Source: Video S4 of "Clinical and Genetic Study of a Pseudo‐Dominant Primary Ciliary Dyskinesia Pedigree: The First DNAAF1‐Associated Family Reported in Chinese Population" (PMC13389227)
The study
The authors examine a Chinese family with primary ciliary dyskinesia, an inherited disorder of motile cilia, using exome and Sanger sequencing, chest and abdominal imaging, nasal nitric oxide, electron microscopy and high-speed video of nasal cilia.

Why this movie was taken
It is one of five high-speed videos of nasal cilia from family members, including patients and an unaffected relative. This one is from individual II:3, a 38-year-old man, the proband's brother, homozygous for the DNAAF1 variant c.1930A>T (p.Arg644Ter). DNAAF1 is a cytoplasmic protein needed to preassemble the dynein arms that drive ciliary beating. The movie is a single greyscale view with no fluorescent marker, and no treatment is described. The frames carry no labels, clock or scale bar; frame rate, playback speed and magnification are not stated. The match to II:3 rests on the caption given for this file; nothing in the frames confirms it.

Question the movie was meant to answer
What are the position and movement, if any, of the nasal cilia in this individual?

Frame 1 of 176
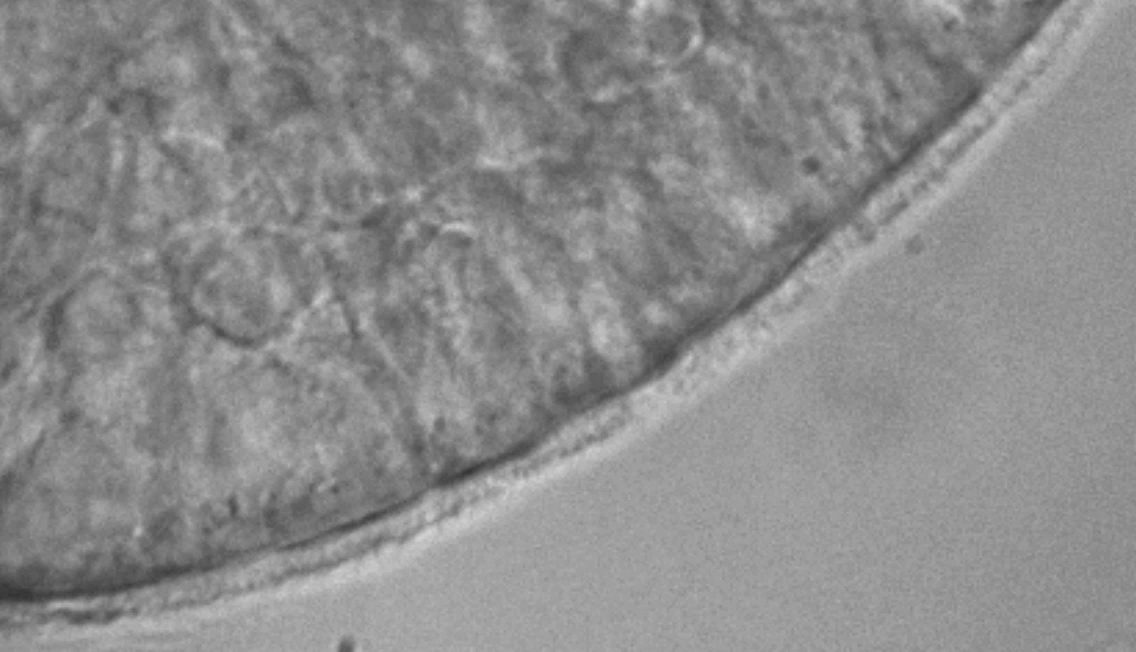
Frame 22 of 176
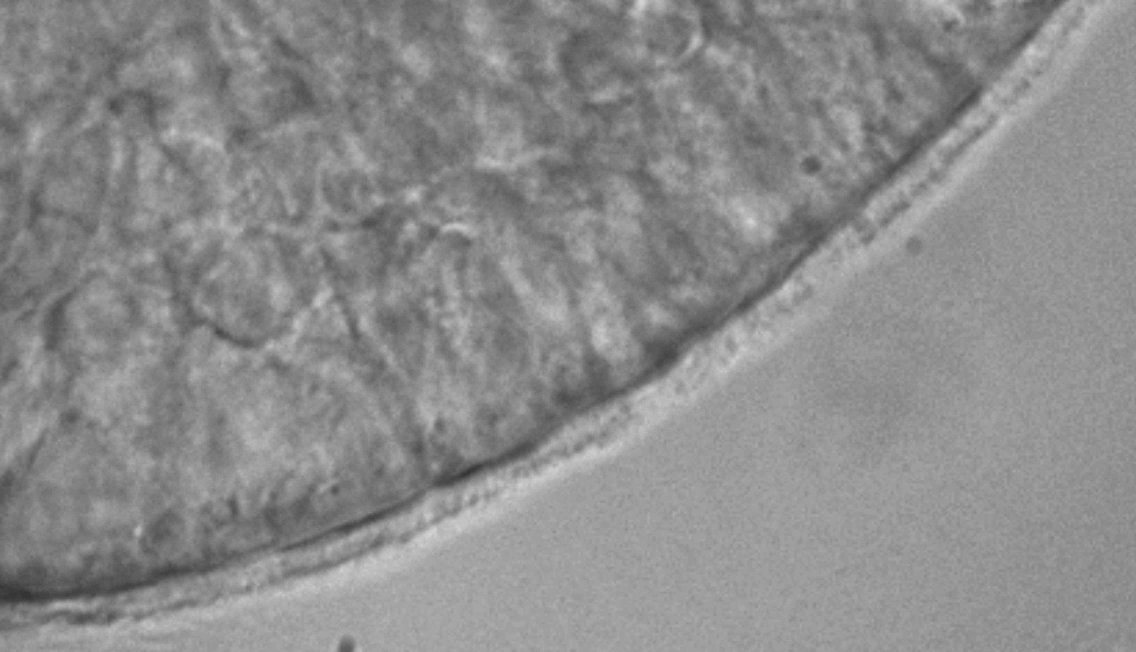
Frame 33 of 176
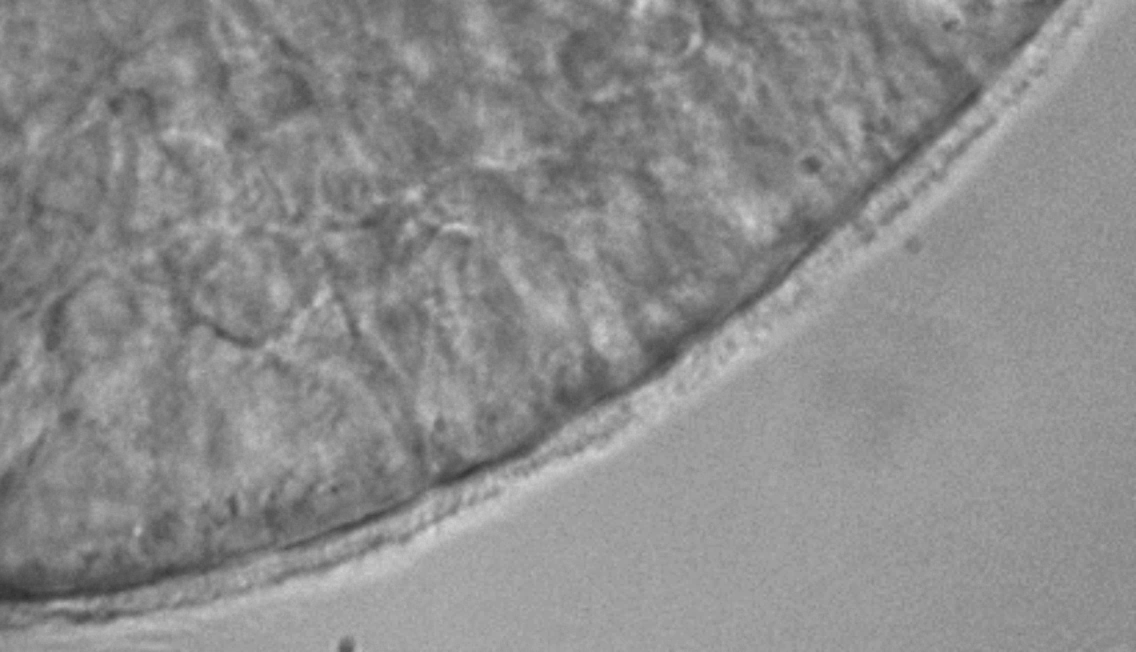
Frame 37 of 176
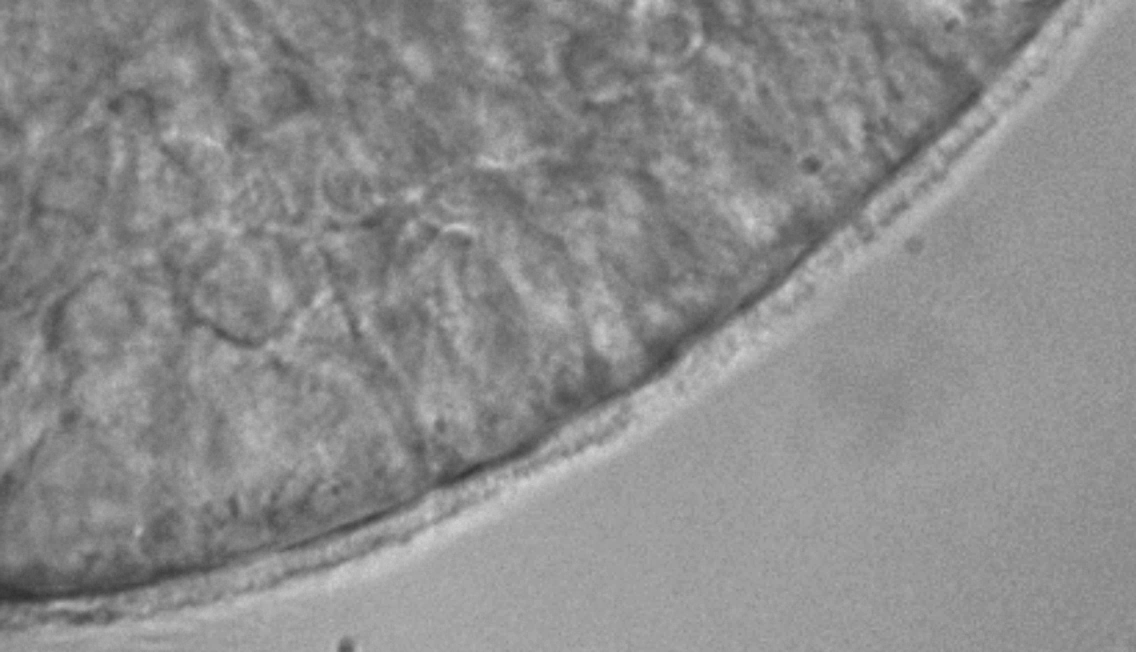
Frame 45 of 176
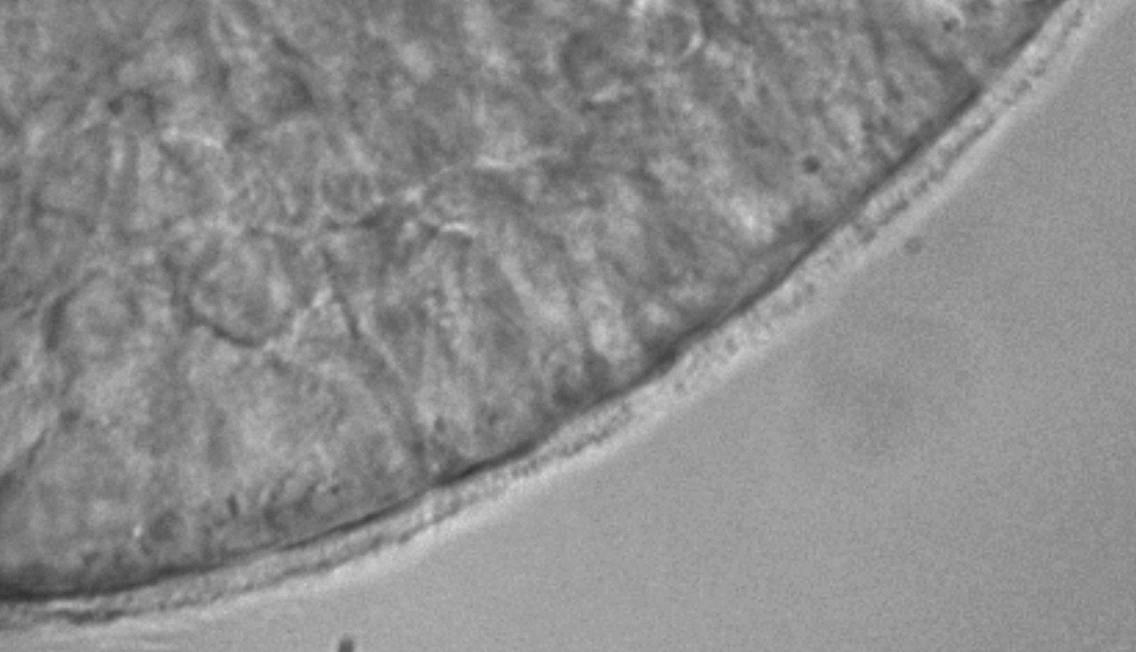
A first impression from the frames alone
Two patches on one edge hold different rhythms and do not lock together. Seen: one patch repeats about every 13–14 frames and the other about every 8–9, a ratio near 1.6, for the whole movie. Two periods argue against a shared vibration, focus change or current. Established: neighbouring healthy cilia can synchronise through the fluid they move. Inference: each cell group may set its own pace from its number or mix of outer and inner arms, so beat rate could report motor dose cell by cell. Differences in mucus load or damage could do the same.

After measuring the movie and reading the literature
Neighbouring nasal cilia patches keep separate rhythms
In one man with an inherited cilia-motor defect, the few nasal cilia patches that still move keep separate rhythms, but his sister's sample and an unaffected relative's sample also show separate rhythms, so this looks like ordinary local pacing and not a readout of the motor defect.

What sets the rhythms could not be tested: there is no dynein stain of the filmed cells, no wash and no frame rate. What can be tested is whether the rhythms are real, different and unlocked.

They are, for the two patches named. Cilia beside the dark clump oscillate at about 13.6 frames per cycle and the mid-edge patch at about 8.5. The periods differ in 4 of 4 quarters. The two slip by six to seven cycles and show no more phase locking than randomised signals. Still tissue, open fluid and brightness show nothing similar, which rules out vibration, focus change and flicker.

The picture is wider than two rhythms. Of seven points along the edge, 19 of 21 pairs are unlocked by this test. Two pairs go against that: two stretches about 230 pixels apart, both at 8.5 frames, pass the locking test, and another pair passes narrowly. One pass is expected by chance. Three of the seven points also change period between thirds, so the finer patchwork is less certain.

Unequal pacing is not particular to this man. It appears in all 3 movies that contain moving cilia. The sister, with the same genotype, has 13.0, 11.4 and 16.1 frames, with 3 of 3 pairs unlocked. The unaffected husband has a main edge at 5.6 and steady lower stretches at 8.6 and 10.3; two points on his main edge lock at 0.99, so the test can find locking. The two immotile sons show no comparable oscillation, although copies of the brother's signals at half strength were recovered there. Repeated frames weaken those two controls.

The best account is ordinary local pacing: small groups of cilia, perhaps one or a few cells, keep their own rhythm. Cell identity is inferred. Stable frequency patches with only local synchrony are known in zebrafish, several frequencies on one nasal sample are a recognised fact of analysis, and heterogeneous beating is recorded in primary ciliary dyskinesia.

A cell-by-cell dose of dynein arms is possible but not needed, since the husband's edge varies about as widely. Electron microscopy gives one section per patient, arms called absent. Mucus load or damage may contribute. Aliasing is unlikely but not closed.

The source paper reports only bent cilia with minimal residual movements; none of its three figure files, all opened, shows ciliary motion. What remains new is small: in two DNAAF1 patients, one movie each, the residual movement is rhythmic and locally paced.

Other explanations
1. Pace set by outer/inner arm dose per cell: untested, about 10% as the main cause. For: both p.Arg644Ter patients have longer frame periods (8-17) than the husband's main edge (5.6), if capture and playback match, which is not stated; Figure 2 shows cDNA traces for II:2 and II:3, so a transcript was amplified, which allows but does not show some protein. Against: the husband has a spread of 5.6 to 10.3 without disease; TEM is one cross-section per patient with both arms called absent.
2. Load by clump or mucus, or damage from brushing: about 35% as a contributor, untested. A lies by a dark clump; the mid-edge varies without one. The husband's slow lower edge could also be loaded or damaged.
3. Shared vibration, focus or illumination: under 2%.
4. Current or drifting debris: under 3%; kymographs show anchored oscillation.
5. Alias of a faster beat: about 5-10%. A's phase stays within 0.07 cycle of a straight line over 11 cycles (SD 0.03), which a beat faster than the frame rate could match only if extremely steady (inference). Against this argument: peak-to-peak jitter is 12%, and no metadata settles it. Unequal rhythms would remain either way.
6. Compression artefact: under 2%.

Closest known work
Nearest: PMC9940908 (opened in passages), zebrafish nose and brain: heterogeneous frequency in stable patches, synchrony only local. Same arrangement; differs in species and in having no motor defect.
PMC4518898 (opened): nasal brushings segmented into beating zones with a frequency for each, because a variety of frequencies occurs on a single sample. Same tissue; methods abstract, no DNAAF1.
PMC12984594 (opened in passages): PCD patients with heterogeneous or mostly static, low-frequency beating, e.g. 3.9 +/- 2.2 and 6.8 +/- 3.8 Hz; no patch map in the passages read.
PMC8835943 (opened in passages): truncated ODAD1, patches of beating cells at reduced rate, outer arms complete in some cross-sections and absent in many; no cell-by-cell link of arms to rate in the passages read.
PMC11020789 (abstract only): assembly-factor gene dosage in Chlamydomonas.
Left as new: only that the residual motion in these two DNAAF1 p.Arg644Ter patients (one movie each) is rhythmic and locally paced.

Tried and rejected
Shared vibration, flicker, splices and duplicate frames in S4; n:m locking of A and B; an A rhythm spread through the field (far 99th percentile r2 0.066); a clean two-rhythm picture; conversion to Hz (no frame rate). In S5 the 16-24 frame signal lies on a round loose cell and was not read as ciliary beat.

